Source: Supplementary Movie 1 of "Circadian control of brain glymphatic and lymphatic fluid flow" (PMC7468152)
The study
The authors inject fluorescent tracer into the CSF of the cisterna magna of anaesthetised mice, follow where it goes, and test whether time of day matters for CSF movement.

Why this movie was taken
It is part of the first in vivo comparison of two times of day. C57BL/6 mice under ketamine/xylazine received albumin-Alexa Fluor 647 (10 µl at 2 µl per min for 5 min) and were imaged through the intact skull on a macroscope, Cy5 channel. Left panel: day (ZT 6-7; ZT 0 is lights on), 6 mice; right panel: night (ZT 18-19), given as 5 mice in the movie description but 6 in the paper. Each panel is an aligned average of its group, not one animal. Colour shows mean pixel intensity, 0 (black) to 50 (pale yellow). The dashed line is the analysed region; the inset marks the middle cerebral artery (MCA), pineal recess (PR) and an olfactory area (Olf.). One frame per min for 30 min, starting when the infusion pump starts. No scale bar in the frames.

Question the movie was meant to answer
Where and when does tracer signal appear over the dorsal brain, and how do the day and night groups compare?

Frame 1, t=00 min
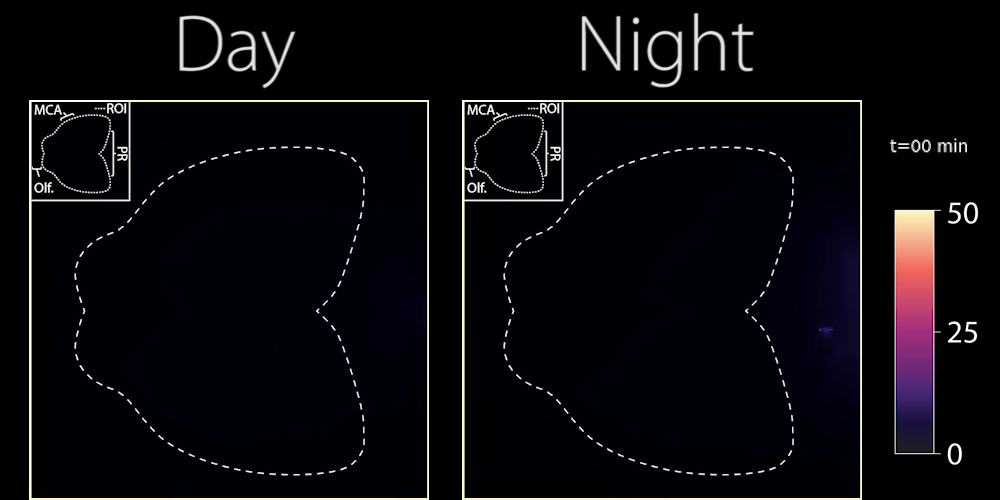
CSF, made largely by the choroid plexus, leaves the ventricles and bathes the brain through the cisterns and subarachnoid space. Work in other rodent studies shows that some of it follows the perivascular spaces around pial arteries, such as the MCA, and enters the cortex along penetrating arteries. There, astrocyte endfeet rich in the water channel aquaporin-4 form the outer boundary, and arterial pulsation probably helps drive the flow. Other CSF leaves the skull, including along olfactory nerves and through meningeal lymphatics. Albumin, a protein of about 66 kDa, travels with this fluid, so its fluorescence reports where cisterna magna CSF has gone. Through intact skull, the signal comes mainly from the brain surface and superficial cortex; it cannot by itself separate perivascular transport from tissue entry. The experiment asks whether delivery differs between the mouse's rest phase (day) and active phase (night), with both groups under the same anaesthesia.

As infusion starts, the tracer has not detectably reached the dorsal cortex in either group: the MCA, pineal recess and olfactory areas are all essentially dark. A faint glow lies behind the cortex, toward the injection site, stronger with one small spot at night. This is probably light from the cannula or the first tracer, and is not evidence of faster night-time flow.

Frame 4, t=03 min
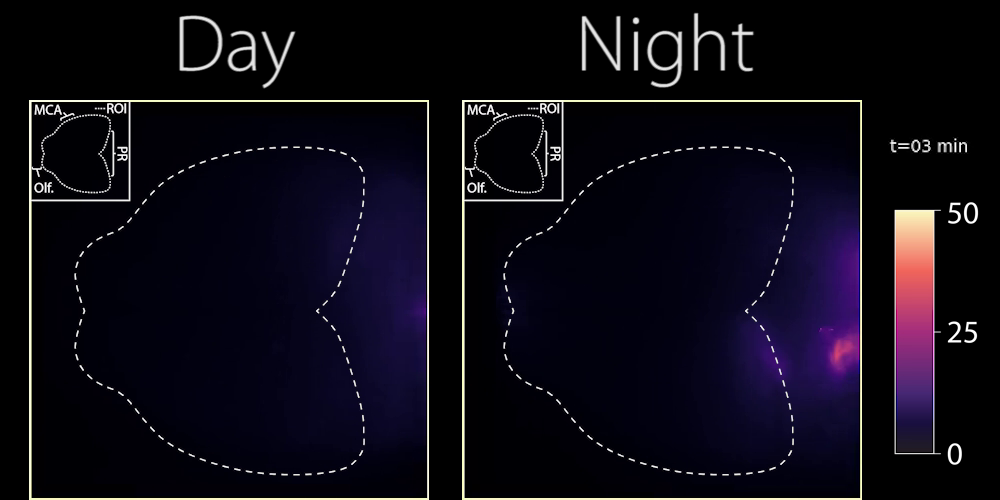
Tracer-laden CSF is now filling the cisterns behind the cortex and beginning to reach its posterior margin. By 3 min about 6 µl has gone in at 2 µl per min, several times the roughly 0.1-0.4 µl per min reported for mouse CSF production, so the infusion itself probably drives much of this early advance. In the day group, a dim, broad glow spreads forward to the back of the hemispheres. In the night group, signal rises mainly after 1 min into a bright patch over the cerebellar region, then a weaker one beside the pineal recess, probably where CSF collects in the cisterns between cerebellum and cortex.

Both night patches lie on one side, so one or two animals, or a local leak, could dominate the average; this is not yet a circadian difference. The MCA territories remain dark, while a barely detectable glow appears at the night olfactory end, perhaps tracer arriving by a ventral route. The small night-time spot has hardly changed, making a fixed artefact likelier than early tracer.

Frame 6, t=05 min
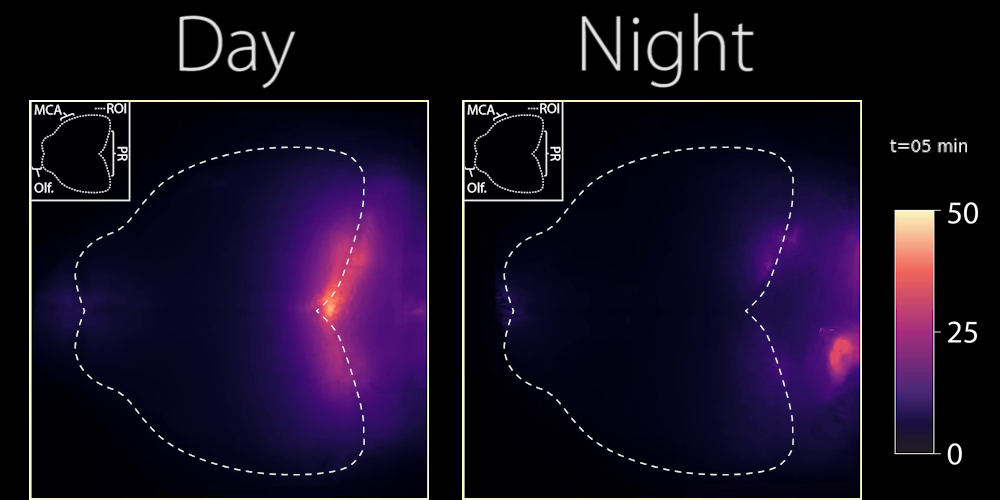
Tracer-laden CSF fills the pineal recess and the cisterns between cerebellum and cortex in the day group, overtaking the night group as the 5 min infusion ends. In day mice, signal rises first along one side of the posterior cortical margin at 4 min, then along both sides, peaking at the midline by 5 min. The cisterns there probably pool CSF, and continuing infusion pressure helps fill them, so this is not yet evidence of entry into tissue.

Night mice now show weak patches on both sides of the recess, but the study's recordings of individual animals (Supplementary Movie 2) show that each comes from a different mouse: one fills by 3-4 min and then dims while another brightens on the opposite side. The average therefore blends one-sided pools; no single pool is seen crossing the midline. The cerebellar patch comes mainly from one more mouse, whose tracer stays near the injection site, making a local pool or leak plausible.

Olfactory signal was slightly ahead at night until 4 min but is now stronger by day, while the intervening dorsal cortex stays nearly dark, favouring a ventral route through the basal cisterns. The MCA territories show at most a faint speck by day. With animals this uneven, the averages cannot yet establish a time-of-day effect.

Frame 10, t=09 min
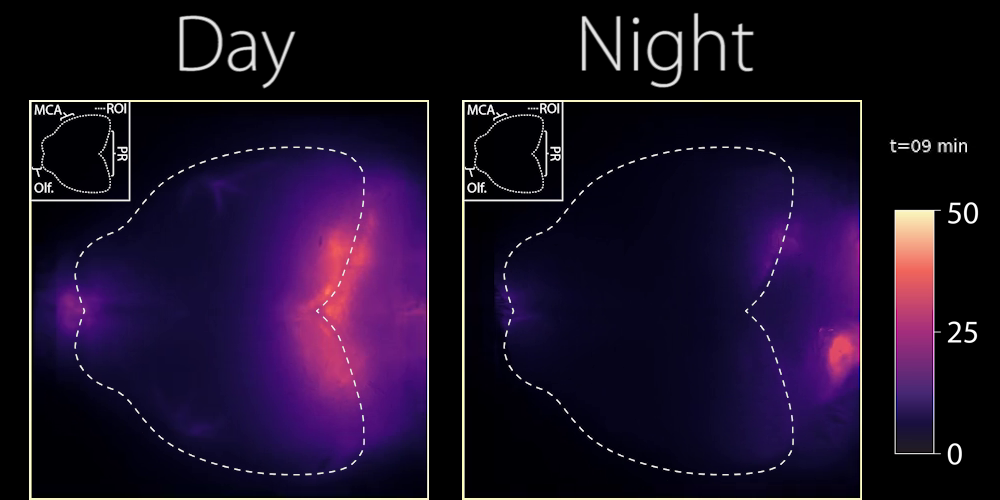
CSF now carries tracer along the MCAs in the day average, the first sign in this movie of periarterial transport over the cortex. A faint trace is discernible on one side by 6 min and sharpens into a branching, vessel-like pattern by 8-9 min, with a weaker counterpart opposite. Recordings of individual animals (Supplementary Movie 2) show that this comes mainly from one heavily filled mouse, with a second contributing on the weaker side; the other day mice have no clear MCA pattern yet. The darker cortex separating these branches from the posterior pool suggests that CSF arrived from the basal cisterns with the arteries. The pattern fits perivascular spaces, but cannot show entry into tissue.

The pump stopped at 5 min, and in other mice the pressure rise from the same infusion is gone within 5 min of stopping (PMC7979157), so arterial pulsation and mixing probably contribute increasingly. The pineal peak dips by 7 min and recovers by 9 min while signal broadens along the posterior cortex. One mouse loses signal from its pool after the pump stops and another fills late, so redistribution is only part of the change. Olfactory signal keeps rising, supporting ventral delivery and perhaps outflow along olfactory nerves.

Night mice show only a slight olfactory gain, no MCA signal and a persistent cerebellar patch. Slower influx, other drainage or a local leak could each explain this.

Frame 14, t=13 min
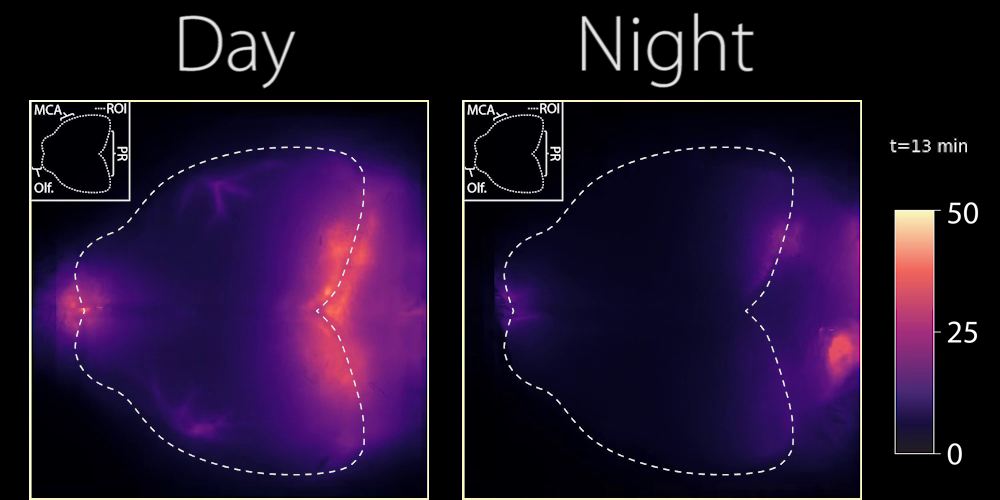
CSF keeps bringing tracer to both MCA territories and the olfactory region in the day average, well after infusion ended. The branches mostly brighten in place, with modest extension, so CSF is probably loading perivascular spaces it had already reached, fed from basal cisterns and perhaps mixed inward by arterial pulsation. The weaker MCA side has now caught up. In individual recordings (Supplementary Movie 2), this owes much to a second mouse filling almost only on that side, so side-to-side timing varies between animals. Dark cortex still surrounds the branches, so widespread tissue entry is not evident.

Olfactory signal rises fastest, with a short midline streak appearing by about 12 min, probably tracer in the fissure between the bulbs or along midline vessels. Its surrounding glow may be partly scattered light. Meanwhile the averaged posterior pool stays nearly level, but this is not a shared balance of supply and loss: one late-filling mouse falls back after 9 min while others rise slowly.

Night mice gain only slight olfactory signal and still show no MCA pattern. Their cerebellar patch, mostly from one animal, barely changes, favouring poorly exchanging or leaked tracer over a pool feeding the cortex.

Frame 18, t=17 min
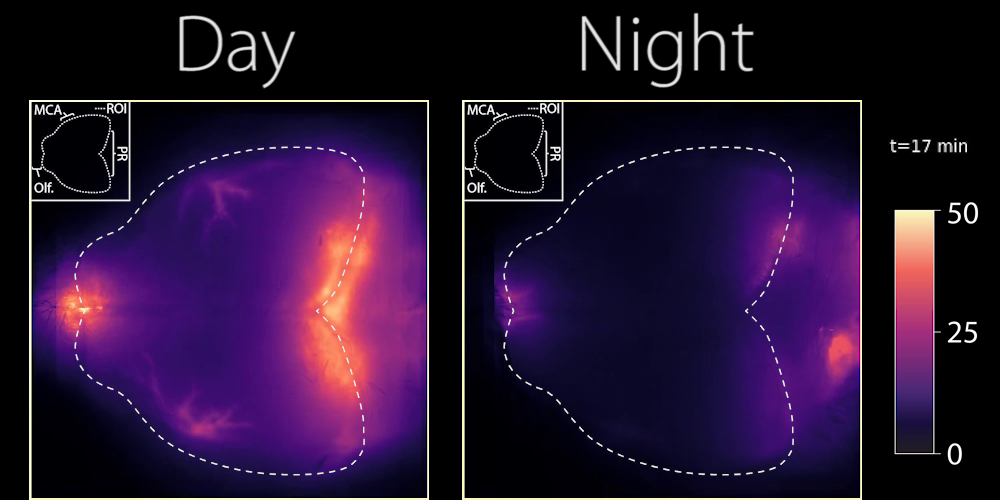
Day mice are still moving tracer-laden CSF onto the dorsal brain 12 min after infusion stopped, so cisternal stores below probably continue to supply it. The averaged posterior pool climbs again, most strongly around the pineal recess and along the adjoining cortical margin, and in individual recordings (Supplementary Movie 2) it is rising in all six day mice.

The MCA perivascular pattern brightens on both sides. The side that lagged is now stronger, with finer branches emerging, consistent with CSF reaching more distal vessel segments. Two mice still supply most of this pattern, but fainter MCA branches are appearing in two others, so periarterial delivery is not confined to the brightest animals. Olfactory signal also keeps rising, which could reflect ventral delivery, outflow along olfactory nerves, or both.

The cortex between these routes is now modestly brighter too. Albumin may be spreading through the subarachnoid space or entering superficial tissue, but light scattered from the brighter pools could produce the same haze.

Night mice gain only slight signal beside the pineal recess and behind the cortex, with no clear MCA branches in the average. Their cerebellar patch holds steady, so little of that tracer visibly reaches the dorsal cortex.

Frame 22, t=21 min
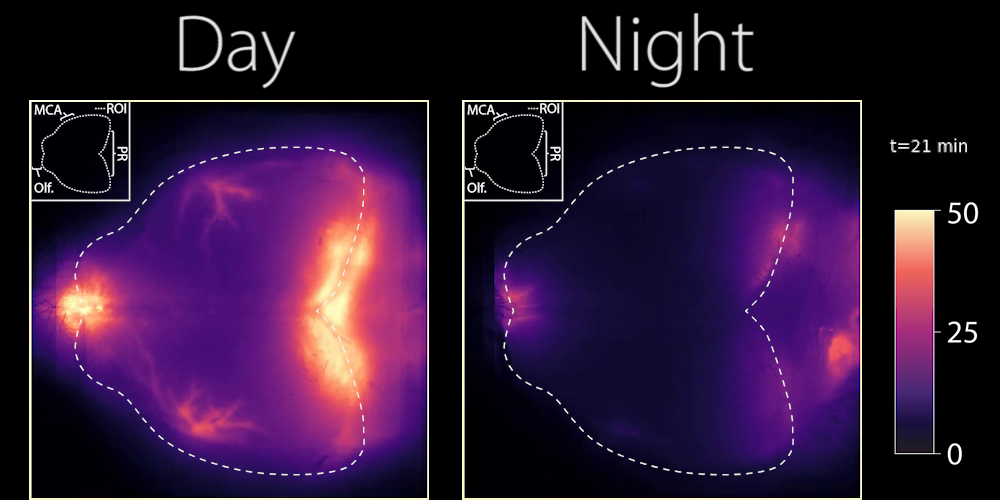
Day mice are concentrating tracer-laden CSF fastest around the pineal recess and at the olfactory end, 16 min after infusion stopped. In other mice, the pressure rise from the same infusion volume and rate was gone within 5 min of stopping (PMC7979157), so this late filling more likely reflects continuing delivery from deep cisterns. The pool climbs steadily each minute and reaches nearly the top of the scale at the midline, so further gains there may be hidden. Some of this tracer may be heading for exit along dural lymphatics near the venous sinuses, which the view cannot resolve.

The MCA trees gain more slowly. A long, thin forward branch becomes clearer on the brighter side, consistent with perivascular filling, but the haze between vessels rises too and may supply part of the branch signal. The trees keep their shape without dissolving into it.

Night mice add a little olfactory and posterior signal and, from about 19 min, a small, faint spot in the MCA territory on one side, with barely a hint opposite. Periarterial delivery is therefore beginning at night too, far more weakly, and waiting longer has not closed the gap.

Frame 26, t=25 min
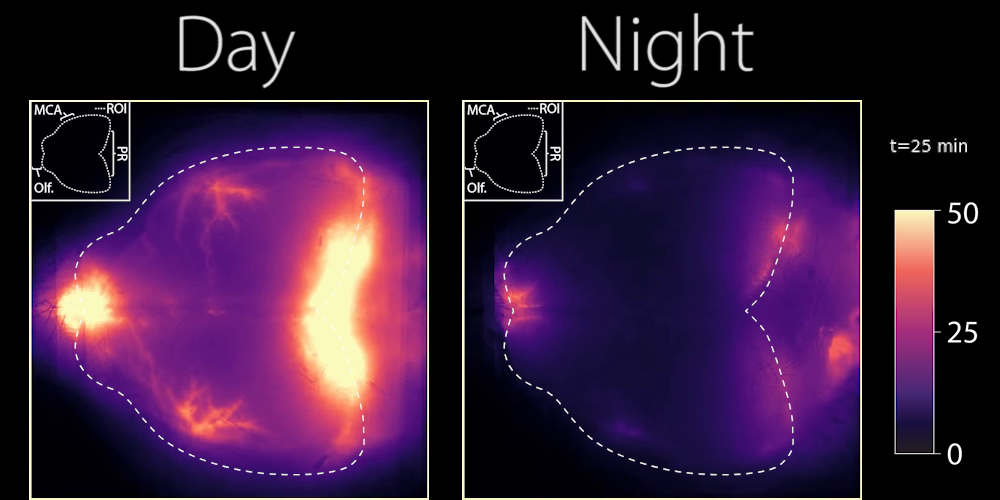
Day mice keep loading tracer-laden CSF into the posterior cisterns and olfactory end 20 min after the pump stopped. Both pools now exceed the display range (the olfactory core by about 23 min), so only their spreading edges can still be followed, and the day-night gap there is understated.

The MCA trees brighten more slowly and keep their shape. From the tree opposite the one with the long forward branch, a thin, winding branch becomes traceable toward the midline, where a small spot also emerges. CSF is probably reaching more distal perivascular segments, although tracer beside a bridging vein could look similar. Individual recordings (Supplementary Movie 2) trace the winding branch to one heavily filled mouse, with midline spots in it and one other, so this detail does not describe the group. The haze between vessels rises too, still without separating tissue entry from scatter.

Night mice now show faint spots in both MCA territories, where the day average had vessel-like signal by 8-9 min. Periarterial delivery at night therefore looks delayed and weak rather than absent. Olfactory signal also inches up, while the cerebellar patch barely changes.

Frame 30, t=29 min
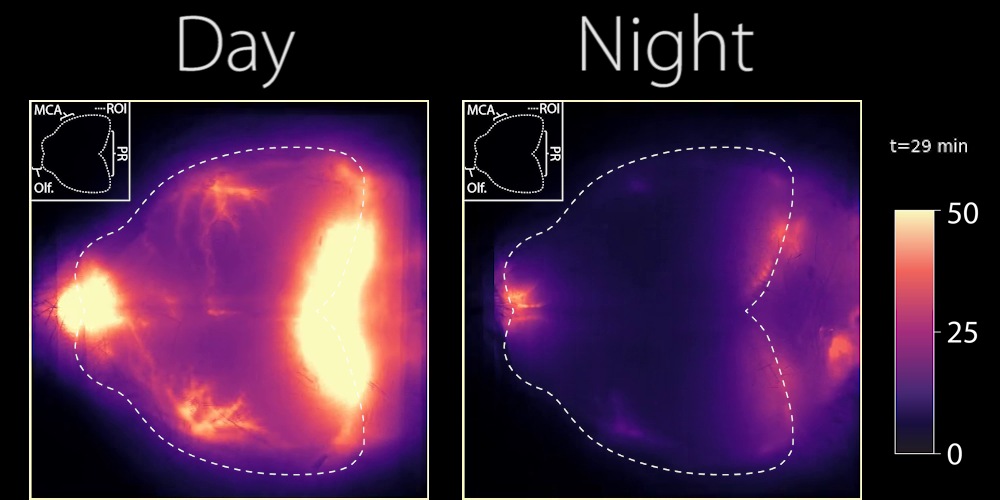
Day mice are still delivering tracer-laden CSF to the dorsal brain 24 min after the pump stopped, with no plateau in sight, so the deep cisterns are probably not yet exhausted. The saturated posterior and olfactory pools widen steadily. Both MCA trees brighten in place, and the winding branch and the midline spot it approaches become clearer, consistent with distal perivascular filling. Haze also thickens between the branches, most strongly in two of the six mice in the individual recordings (Supplementary Movie 2). In another mouse study, sections showed no significant albumin in the parenchyma 30 min after cisterna magna injection (PMC7706057), so surface CSF and scattered light may explain much of the haze; tissue entry here is unproven.

Night mice gain a little olfactory and MCA signal, one MCA spot lengthening into a short streak, so this route works but carries far less visible tracer. The nearly static cerebellar patch, mostly one animal, still looks poorly exchanging.

Weaker delivery and diversion elsewhere could both contribute. The same study reports more perivascular aquaporin-4 polarisation by day and more drainage to lymph nodes at night. This movie measures neither, and two time points alone cannot establish an internal clock.

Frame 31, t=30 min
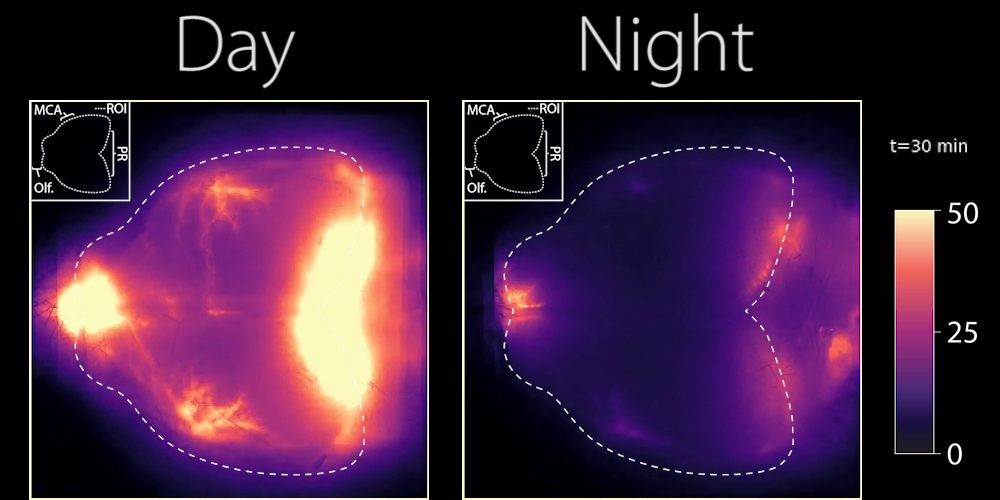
Day mice are still gaining tracer-laden CSF in this last minute at about the same pace as in the minutes before, so delivery has not levelled off. The saturated posterior and olfactory pools widen by roughly a tenth in area, the MCA trees and the haze between them each brighten slightly, and the trees keep their shape. The midline spot is a short streak along the fissure, consistent with tracer around midline vessels. Night mice also keep creeping up, mainly at the olfactory end and along the posterior margin.

Over 30 min, CSF in the day average reached the posterior cisterns and olfactory end by about 5 min and the MCAs by 6-9 min, the early MCA signal coming mostly from two mice. At night, the posterior and olfactory signals began no later, at 3-4 min, but stayed weak, and MCA spots appeared only from about 19 min. Both groups received the same dose, so the missing night tracer probably stayed deep, went down the spine, drained away or leaked. Shared anaesthesia makes ordinary sleep-wake behaviour an unlikely direct cause, although anaesthetic depth could itself vary with time of day.

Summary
CSF carries albumin from the cisterna magna through the cisterns and subarachnoid space. Some follows perivascular spaces around pial arteries, and some leaves along nerves and meningeal lymphatics. In day mice, tracer reached the back of the hemispheres by 3 min and, by 5 min, peaked at the pineal recess and appeared at the olfactory end. Branching MCA patterns emerged at 6-9 min, separated from the posterior pool by darker cortex, so basal cisterns probably supplied them; recordings of individual animals (Supplementary Movie 2) show that two mice produced most of this early pattern. Although the pump stopped at 5 min, signal was still rising steadily at 30 min, probably fed from deep cisterns and mixed inward by arterial pulsation. Both pools exceeded the display range by 25 min, while the MCA trees brightened mostly in place. Haze between vessels thickened, chiefly in two mice, but scatter and surface CSF cannot be separated from tissue entry. Night mice began to fill the posterior margin and olfactory end by 3-4 min but only weakly, showed an MCA spot on one side from about 19 min and on both by 25 min, and kept a nearly static cerebellar patch that came mainly from one animal.

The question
Tracer appears first at the posterior cisterns, then the olfactory end, then the MCA territories. Posterior and olfactory signals do not start earlier by day, but they grow far larger; MCA signal appears both earlier and stronger. Compare 5 min (pineal recess), 17 min (MCA trees against none clear at night) and 30 min (saturated day pools against modest night signal). The averages answer where and when, but hide large differences between animals. Individual recordings of six day and five night mice show overlapping mid-cortical signal through 21 min, then a gap: by 30 min the dimmest day mouse is brighter there than the brightest night mouse. The late difference therefore does not rest on one outlier, although saturation hides its size. Neither movie separates perivascular influx from tissue entry, drainage or leakage, or shows that an internal clock is responsible.

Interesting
1. Night is not simply day delayed. Night olfactory signal starts by 3-4 min and at 30 min approaches the day level at 17 min, but night MCA branches then stand out only as much as day branches at about 8-12 min, and the pineal midline stays below its 5 min day level. Night CSF may favour ventral and olfactory routes, but the average mixes animals, and one supplied most of the early olfactory signal. Low to moderate confidence in the pattern, low in the cause; test with unsaturated regional curves per animal and whole-head MRI.

2. The night cerebellar patch barely exchanges and belongs mainly to one mouse, whose cortex stays the darkest although a thin MCA tree eventually appears. Leaked or trapped tracer could explain that animal, but leaving it out raises the night mean at 30 min only from about 16 to 18, against 35 by day even without the brightest day mouse, so it does not create the gap. Moderate confidence; measure total tracer recovered per animal.

3. The day plateau at 9-13 min is partly an averaging effect: one late-filling mouse falls back while others rise slowly. However, posterior signal stalls or dips in three mice between 5 and 9 min, just after the pump stops, then climbs. Infusion-driven filling may give way to slower supply from deep cisterns. Low to moderate confidence; record intracranial pressure alongside unsaturated individual curves and vary infusion rate.

